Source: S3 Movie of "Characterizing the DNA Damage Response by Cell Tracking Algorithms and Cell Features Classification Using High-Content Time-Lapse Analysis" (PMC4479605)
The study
The authors film living MCF10A cells, a non-malignant human mammary epithelial line, before and after different X-ray doses, and use automated image analysis to follow the DNA repair protein 53BP1 in individual nuclei.

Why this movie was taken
It is one of three example cells given 10 cGy (0.1 Gy), a low dose in this study. The cells express 53BP1-mCherry and histone H2B-GFP (which marks nuclei); this grey-scale movie has a single panel, apparently the 53BP1-mCherry channel, though the caption does not name it. 53BP1 can gather into bright spots called foci, which also occur without irradiation. Images were Z-stacks (20x objective) projected to 2D; the movie is cropped around one nucleus and computationally aligned to reduce its drift and rotation. Frames 1–4 are before irradiation, 15 min apart; frames 5–13 are after it, 5 min apart, reaching 45 min; frames 14–46 are 15 min apart, reaching 9 h. No clock or scale bar; the paper gives 1 pixel = 0.1 µm² for its foci measurements, possibly valid here.

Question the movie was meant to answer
Where in the nucleus is 53BP1 signal seen over time before and after a low X-ray dose, and do its positions change?

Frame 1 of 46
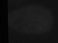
The living MCF10A mammary epithelial cell shown here is undamaged by any X-ray so far, and its nucleus holds 53BP1 as a mostly dispersed pool. If this is the 53BP1-mCherry channel, as seems likely, the faint, nearly even haze filling the oval nucleus is free or transiently bound protein, and no compact focus stands out. A few slightly dimmer patches inside the nucleus are probably nucleoli, which 53BP1 tends to avoid, though the contrast is too weak to be sure. The absence of foci is meaningful because dividing cells often carry some without irradiation, for example around DNA left under-replicated in the previous cycle.

From other work, a double-strand break activates the kinase ATM, which phosphorylates H2AX around the break; MDC1 then recruits the ubiquitin ligases RNF8 and RNF168. 53BP1 reads the resulting ubiquitin mark on H2A together with methylated H4, accumulates over the flanking chromatin, and shields the ends from resection, favouring end joining. The 0.1 Gy dose should cause only a few breaks per nucleus, so single foci can be followed. The experiment asks where they arise, how long they last, and whether they move with or through the nucleus.

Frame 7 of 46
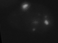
The nucleus is concentrating its 53BP1 from a dispersed pool into a few large foci, as expected when broken DNA is being marked. Only one or two barely visible specks lie near the tapered nuclear end at frames 2–3. At frame 4 two foci become clear, one near the upper nuclear edge and one toward the lower right, with a smaller spot already beside the second. The main pair brightens fastest by frame 5 and keeps growing through frame 7, when a small lower focus, first faint at frame 6, is distinct. Meanwhile the nucleoplasmic haze falls by about two-fifths, mostly between frames 4 and 5, yet the summed nuclear signal does not fall. That favours redistribution onto damaged chromatin over bleaching.

Frame 4 is listed as pre-irradiation, so taken literally the first foci began spontaneously. But their rapid growth and the abrupt shift of the field after frame 3 make me suspect the dose fell between frames 3 and 4. In a sister cell given the same dose a new focus is also first faint at frame 4 and bright at frame 5, and the authors' own “before” images use frames 1–3 only. This supports the suspicion without settling it.

The main foci turn together by about 17° with nearly constant spacing, while the tapered nuclear outline keeps its orientation. The nuclear contents are therefore probably turning within a held outline, or the nucleus is rolling; poor alignment alone would turn the outline too. The hazy central patch does not follow, perhaps because it lies at another depth.

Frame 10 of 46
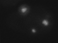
The nucleus is now holding most of its visible 53BP1 in three foci, as one minor site grows while others fade. The lower focus brightens and becomes compact, fastest between frames 9 and 10, suggesting continued recruitment as ubiquitin marks spread around a break. Over the same 15 minutes, the central patch and the spot beside the right-hand focus fade almost to background. Those sites may have been repaired quickly or lost 53BP1 to the stronger foci. But the upper focus also gains a broad halo around a smaller core, so a shift in depth or nuclear tilt could explain part of both the gain and the losses. The right-hand focus broadens into two lobes, possibly neighbouring repair domains or reshaped chromatin.

The upper focus moves closer to both other foci, mostly in the last step. In-plane turning, my earlier explanation, cannot shorten those distances. Nuclear tilting or deformation could, as could local chromatin movement; a flat projection cannot separate them.

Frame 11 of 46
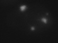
The nucleus keeps its three main 53BP1 foci in a fixed arrangement over these 5 minutes, so no focus visibly moves relative to the others. All three shift by nearly the same distance in the same direction, which points to drift of the whole nucleus or imperfect alignment rather than chromatin movement. The closer spacing reached at frame 10 holds, so that change did not simply reverse.

The minor site beside the right-hand focus is compact again, at the same offset where only a faint blur remained before. That makes rapid repair, which I suggested for it earlier, unlikely; the site probably persisted and was poorly resolved. The upper focus loses its halo at the same step, while the lower and right-hand foci dim and the right-hand one becomes wedge-shaped. Such mixed, abrupt changes fit altered depth or nuclear tilt better than coordinated 53BP1 release, although some real exchange of protein is possible.

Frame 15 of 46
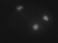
The nucleus keeps its three main 53BP1 foci for these 40 minutes, but the protein shifts between them. The lower focus gains several-fold in summed signal, mostly after frame 13, suggesting continued recruitment. The right-hand focus becomes more compact and brighter by frame 15. The upper focus holds its peak through frame 13, then loses over half its signal by frame 15 and narrows into a two-lobed streak, perhaps as 53BP1 starts to leave or its chromatin domain reshapes. The three foci together stay within about a tenth of the same total, as competition for a limited pool would predict, although tilt could also trade signal between them. The minor site fades through frames 12 and 13 and can no longer be separated from its neighbour at frame 14; repair, merging or a change of depth are all possible.

All three foci turn in the same sense, but the nuclear outline does not turn with them, so the nuclear contents appear to rotate within it or the nucleus rolls. The upper focus also moves away from the right-hand focus from frame 13 and from the lower one from frame 14, so the closer spacing I said had held was temporary. This reversal, of only about a tenth, fits nuclear tilting or flexing better than directed clustering of breaks, though local chromatin movement remains possible.

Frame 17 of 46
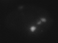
The upper focus is losing its 53BP1, probably because its break is being repaired. It dims in two successive steps and is only a faint trace by frame 17, about 1 h 45 min after irradiation by the stated schedule. The decline began before frame 15 and shows no rebound so far, so I now favour real release over a passing tilt, although loss of focus remains possible. In other cells, end joining resolves many low-dose foci within hours.

Meanwhile the lower focus brightens, so disassembly is local rather than nucleus-wide; recycled 53BP1 may help feed it. The right-hand focus becomes dimmer and broader by frame 17.

A small site appears against the lower focus at frame 16, and at frame 17 one lies beside the right-hand focus. The main pair keeps its spacing, so if these are one site, it crossed roughly half that gap in 15 minutes, unusually far for chromatin. Two separate sites, a piece split from the right-hand focus, or changing depth are alternatives.

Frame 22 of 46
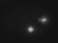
The upper focus has released its 53BP1, consistent with completed repair: it is a bare trace at frame 18, gone by frame 19 and does not return, so a passing tilt is now unlikely.

The remaining sites behave differently. The lower focus stretches briefly, then rounds up and brightens, so its damage signal persists at about 3 h. The small site seems to travel around the right-hand focus, from its inner side at frame 17 to its outer side by frame 22, brightening as the original focus dims after frame 20. The bright member of the pair is thus probably the newcomer, although 15-minute gaps leave identity uncertain.

The original focus, lower focus and a faint nearby speck keep nearly the same arrangement, so whole-nucleus rotation cannot explain this. It strengthens the idea of one mobile site at frames 16–17. Local chromatin movement is likely, perhaps helped by cytoskeletal forces on the nucleus, though projected depth changes or 53BP1 redistribution between neighbouring domains could mimic it.

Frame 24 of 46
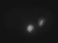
The nucleus keeps 53BP1 at its two main damage sites to about 3.5 h, but the right-hand site is losing signal and being reshaped. Its bright member dims at frame 23, when the site loses about a fifth of its summed signal, and the fainter inner member, the original focus, nearly disappears. By frame 24 the pair has become one dim, slanted streak, so I can no longer tell newcomer from original. They may have merged, or the original may have released its 53BP1, or they may simply overlap in projection.

The streak also lies about a fifth closer to the lower focus, almost all of it in the last step. That focus broadens and elongates along a similar slant while its peak dims but its summed signal holds, and the faint speck fades out. Simultaneous changes at separate sites suggest nuclear tilting or internal deformation, with altered focus possibly adding to the spread, more than clustering of breaks; the nuclear outline hardly changes, so any tilt is modest. The dimming before this shift may be early 53BP1 release, but completed repair is not established. The lower focus remains large, so its damage signal persists.

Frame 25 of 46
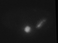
The right-hand damage site is being drawn out, while the lower focus returns to a compact, round domain that still holds abundant 53BP1 at about 3 h 45 min. The streak becomes roughly half again as long and thinner, with its brightest part at the inner end and a faint knot at the outer end. Its peak dims as it lengthens, yet its summed signal falls only about a twentieth, so the protein is mainly spreading over stretched chromatin, with little net loss in this step.

The two-ended form suggests that both members of the earlier pair may still be present and separating again, which weakens complete merger or full release of the original. Because the lower focus rounds up as the streak elongates, uniform nuclear stretching or defocus fits poorly. Local chromatin deformation is now more likely, though uneven tilting could contribute. The streak's middle moves away from the lower focus but its bright inner end does not, so this is mainly reshaping, not clear travel of the whole site.

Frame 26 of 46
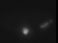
The nucleus now seems to be pulling its two remaining damage regions apart, at about 4 h. The gap between the lower focus and the inner end of the right-hand streak widens by about half, and the streak with its outer knot lengthens by at least as much. That inner end held its distance at frame 25, so what I called mainly reshaping now includes clear separation. The nuclear outline also lengthens slightly along the same axis, so some stretching, flattening or tilting back toward the image plane is likely, perhaps under cytoskeletal force. But uniform stretching on that scale is far too small to open the gap, the lower focus does not stretch along the same line, and the streak turns while the line joining the two sites barely does, so local chromatin movement probably contributes most.

The streak's 53BP1 dims and divides into two joined lobes and a detached outer knot. Its summed signal falls by about a fifth, so partial release joins the spreading, though this is not proof of repair. The lower focus keeps its peak but becomes lopsided, with its upper part fading: its damage signal persists while its domain is reshaped.

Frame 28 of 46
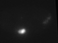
The nucleus is sustaining 53BP1 at one damage site while the other loses it, by about 4.5 h. The lower focus elongates into a bright lobe facing the streak and a dimmer lobe on the far side, then brightens sharply, mostly at frame 28, when its summed signal also rises by about a third. Its footprint does not shrink, so compaction alone is a poor explanation; renewed recruitment is likely, perhaps fed by released protein, though better focus could add to it. The two lobes may be neighbouring repair domains or one reshaped domain.

The right-hand streak bends into a hook at frame 27, then fades into weak beads with about half the signal it had at frame 26, consistent with 53BP1 leaving in patches, although repair remains unproven. Its inner end moves about a third farther from the lower focus at frame 27 and then only slightly more, yet the streak does not lengthen. Nuclear stretching therefore fits still less well: local chromatin bending and displacement, or uneven nuclear tilt, explain this better.

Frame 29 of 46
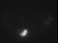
The lower damage site is opening into several joined 53BP1 domains, so its signal persists at about 4 h 45 min while its chromatin is probably being reshaped. The bright lobe seen at frame 28 lengthens and resolves into two lobes, with the dimmer far lobe still attached, giving a bent chain. Its peak falls by about an eighth while its summed signal stays level, so this is redistribution rather than release. The gain made at frame 28 also survives the opening, which strengthens renewed recruitment there over a mere overlap of lobes. In other cells, irregular “amorphous” 53BP1 foci stretch and collapse and contain subcompartments, whereas compact ones stay largely still (PMC12461648); droplet-like fusion and rarer splitting have also been reported. Either could apply here, as could tilt.

The right-hand streak keeps losing 53BP1: its middle bead disappears, leaving two faint, separate patches, consistent with patchy disassembly. The sites shift largely together and their gap barely changes, so their earlier separation has stalled.

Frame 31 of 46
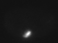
The nucleus is reduced almost to one 53BP1 site by about 5 h 15 min, as the right-hand site completes most of its slow loss of protein. Its two patches shrink to weak beads at frame 30 and leave only a barely detectable trace at frame 31. The lower focus sharpens over the same interval, so general bleaching or defocus explains this poorly. Completion of repair is now more likely, though local depth change remains possible.

The lower damage site reverses the opening I described at frame 29: its two bright lobes blend into one body at frame 30, then form a narrower, brighter rod at frame 31, still with a dim far tail. The lobes were therefore probably not lastingly separate. Compaction, droplet-like fusion or overlap in projection could raise the peak without new recruitment. The rod also turns somewhat, while the line toward the right-hand trace does not turn with it, favouring local reshaping or nuclear tilt over in-plane nuclear rotation.

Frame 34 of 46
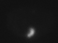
The last damage site keeps reshaping without resolving, so by about 6 h some breaks, or the chromatin marks around them, probably still hold 53BP1. Its rod bends at frame 32 as the dim tail stretches out, shortens and thickens at frame 33, then opens into a crescent at frame 34. This back-and-forth fits a flexible chromatin domain or several linked domains changing arrangement, with tilt still possible.

The site's peak dips and recovers before falling by roughly a quarter at frame 34. Its half-maximum area grows by about two-fifths at that step, and its summed signal falls by only a twentieth to a tenth. Spreading therefore accounts for most of the drop; a little release or altered focus may add to it.

The right-hand trace is no longer distinguishable, consistent with the near-complete loss of protein I described. The faint nuclear outline remains as a reference and keeps nearly the same orientation, so the bending is a change of the site itself, while its small shifts of position could still be nuclear drift or imperfect alignment.

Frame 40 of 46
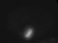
The last large damage site still holds its 53BP1 at about 7.5 h, so release has not taken over. Its peak stays roughly level after frame 34 while its summed signal rises by about a sixth, so the site is slowly gaining protein as it broadens. Such persistence fits a hard-to-repair break or cluster. A 53BP1 nuclear body, which in other cells marks inherited replication damage from the onset of G1 (PMC5751214), is also possible, but this site was first detected as a faint spot about 10 minutes after the stated irradiation and grew over hours, which suits that origin less well. The movie shows no cell-cycle stage.

The crescent folds into an elbow at frame 35, its upper arm fades or shortens at frame 36, and by frames 38–40 the domain is a thick, nearly straight rod. The rod turns steeper while a faint speck beside it, perhaps a minor 53BP1 site, keeps nearly the same offset and the nuclear outline does not turn. Local chromatin rearrangement therefore explains the turning better than in-plane nuclear rotation; their shared shift is probably drift.

A few other faint specks come and go. One at the far nuclear edge at frames 35–37 gives way to several at frame 38, and one lies in the nuclear interior from frame 38, suggesting small, short-lived lesions.

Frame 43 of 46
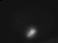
The last large damage site keeps its 53BP1 to about 8 h 15 min while the protein becomes unevenly distributed within it. Its peak rises slightly from frame 40 and its summed signal by about a sixteenth, so there is still no sign of net release. The rod lengthens at frame 42, with a swollen end toward the nuclear interior. By frame 43 that end is broad and brightest, while the opposite end tapers and dims. Chromatin in the domain may be compacting at one end, or linked subdomains may be rearranging; slow release from the tapered end is possible, as is one end tilting out of focus.

The domain also turns to a shallower angle, by nearly 20° at frame 42, while the nuclear outline keeps its orientation. The neighbouring speck, last faintly seen at frame 41, is lost as a second reference, but turning of the whole nucleus in the plane is an unlikely explanation; local rearrangement, tilt or turning of the contents within the outline remain possible. Such persistence still fits a slow-to-repair break better than anything the movie can distinguish from a 53BP1 nuclear body.

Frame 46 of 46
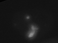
The last large damage site unfolds again, and a separate 53BP1 focus grows in the nuclear interior, so at 9 h the nucleus is still signalling damage. The rod abruptly extends inward at frame 44 and its peak drops by roughly a quarter, then its inner end broadens and forks into two dim arms by frame 46. The summed signal falls much less at frame 44 and is down by about a sixth at frame 46, so chromatin subdomains are mainly separating and spreading the protein, with some release or altered depth. The outer end is now brightest, so the inner-end compaction I proposed at frame 43 was at best temporary.

The interior focus is faint at frame 44 and brightens through frame 46, consistent with fresh recruitment, perhaps partly of protein given up by the large site. A very faint speck lay near the same place at frames 38–40, so this may be an old site flaring up rather than a wholly new one. If new, its late onset suggests a spontaneous or replication-linked lesion more than a direct X-ray break; a site moving into focus or a detached fragment is also possible. A second, much fainter speck shows toward the far nuclear end.

Across the movie, 53BP1 sites differ in lifetime and some shift locally; neither radiation origin nor completed repair is proven.

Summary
In other cells, a double-strand break triggers ATM and RNF8/RNF168 signalling, whose chromatin marks recruit 53BP1. This protein shields the ends and favours end joining.

Here the nucleus begins with diffuse signal, presumably 53BP1, and no clear focus (frames 1–3). Two foci are clear at frame 4, listed as pre-irradiation, and grow as the diffuse pool falls by about two-fifths; a third, first faint at frame 6, becomes prominent by frame 10 (30 min).

The sites then have different fates. The upper focus dims from frame 14 (1 h) and is gone by frame 19 (2 h 15 min), consistent with repair. The right-hand site is joined by a second spot, is drawn into a streak (frames 24–26, 3.5–4 h), breaks into beads, and is a bare trace by frame 31 (5 h 15 min). The lower focus keeps gaining signal to about frame 43 and persists to 9 h, repeatedly folding and opening, so a damage signal probably remains there. An interior focus grows at frames 44–46 (8.5–9 h), near a very faint speck seen at frames 38–40.

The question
The movie answers this partly. 53BP1 is diffuse in frames 1–3, then concentrates at a few separate sites, at first near the upper nuclear edge, on the right and in the lower nucleus.

Their positions do change. Between frames 4 and 15 the upper and right-hand foci turn together by about 30° while the nuclear outline keeps its orientation, so the contents turn within it or the nucleus rolls. Spacing shortens slightly at frame 10 and reopens from frames 13–14, a small spot seems to pass around the right-hand focus (frames 17–22), and the streak separates from the lower focus (frames 25–27) far more than the outline lengthens. In-plane drift or rotation cannot explain these later changes. Local chromatin movement is likely, but tilt, deformation and projected depth remain possible.

With one cell and no clear early focus to track before frame 4, the movie cannot show that X-rays caused the foci or their motion. Dose timing is also uncertain: in a sister cell given the same dose a new focus is likewise first faint at frame 4, and the authors' “before” images use frames 1–3 only, so frame 4 may follow the dose.

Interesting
The right-hand site stretches into a streak while the lower focus stays round (frame 25), with little loss of signal in that step, then bends and fragments. Chromatin there may be pulled locally, perhaps through the nuclear envelope; in mouse cells microtubules and SUN1/2 promote the mobility of breaks (PMC12174318). I am moderately sure of the deformation and unsure of the force. Imaging H2B in 3D with and without disrupting actin, microtubules or LINC complexes would test it.

The persistent lower focus opens and recloses (frames 28–35), then forks at frames 44–46, and its summed signal changes much less than its peak. It may contain linked chromatin subdomains or behave like a droplet; shape-changing 53BP1 foci with subcompartments are known from other cells (PMC12461648). The reshaping is secure apart from some possible tilt, but its mechanism is not. Super-resolution imaging with γH2AX and photobleaching could separate these, and a cell-cycle reporter could test for a nuclear body.

The signal held in foci stays within a narrow range from frame 5 onward while individual sites come and go, and the total nuclear signal does not fall as the diffuse pool fades. Sites may therefore compete for limited 53BP1. My confidence is moderate, because the images are flat projections and focus contributes; breakdown of unbound 53BP1 after irradiation, reported elsewhere (PMC4206297), could also lower the haze. Measuring total nuclear signal in 3D, with bleaching controls and varied 53BP1 levels, would test this.

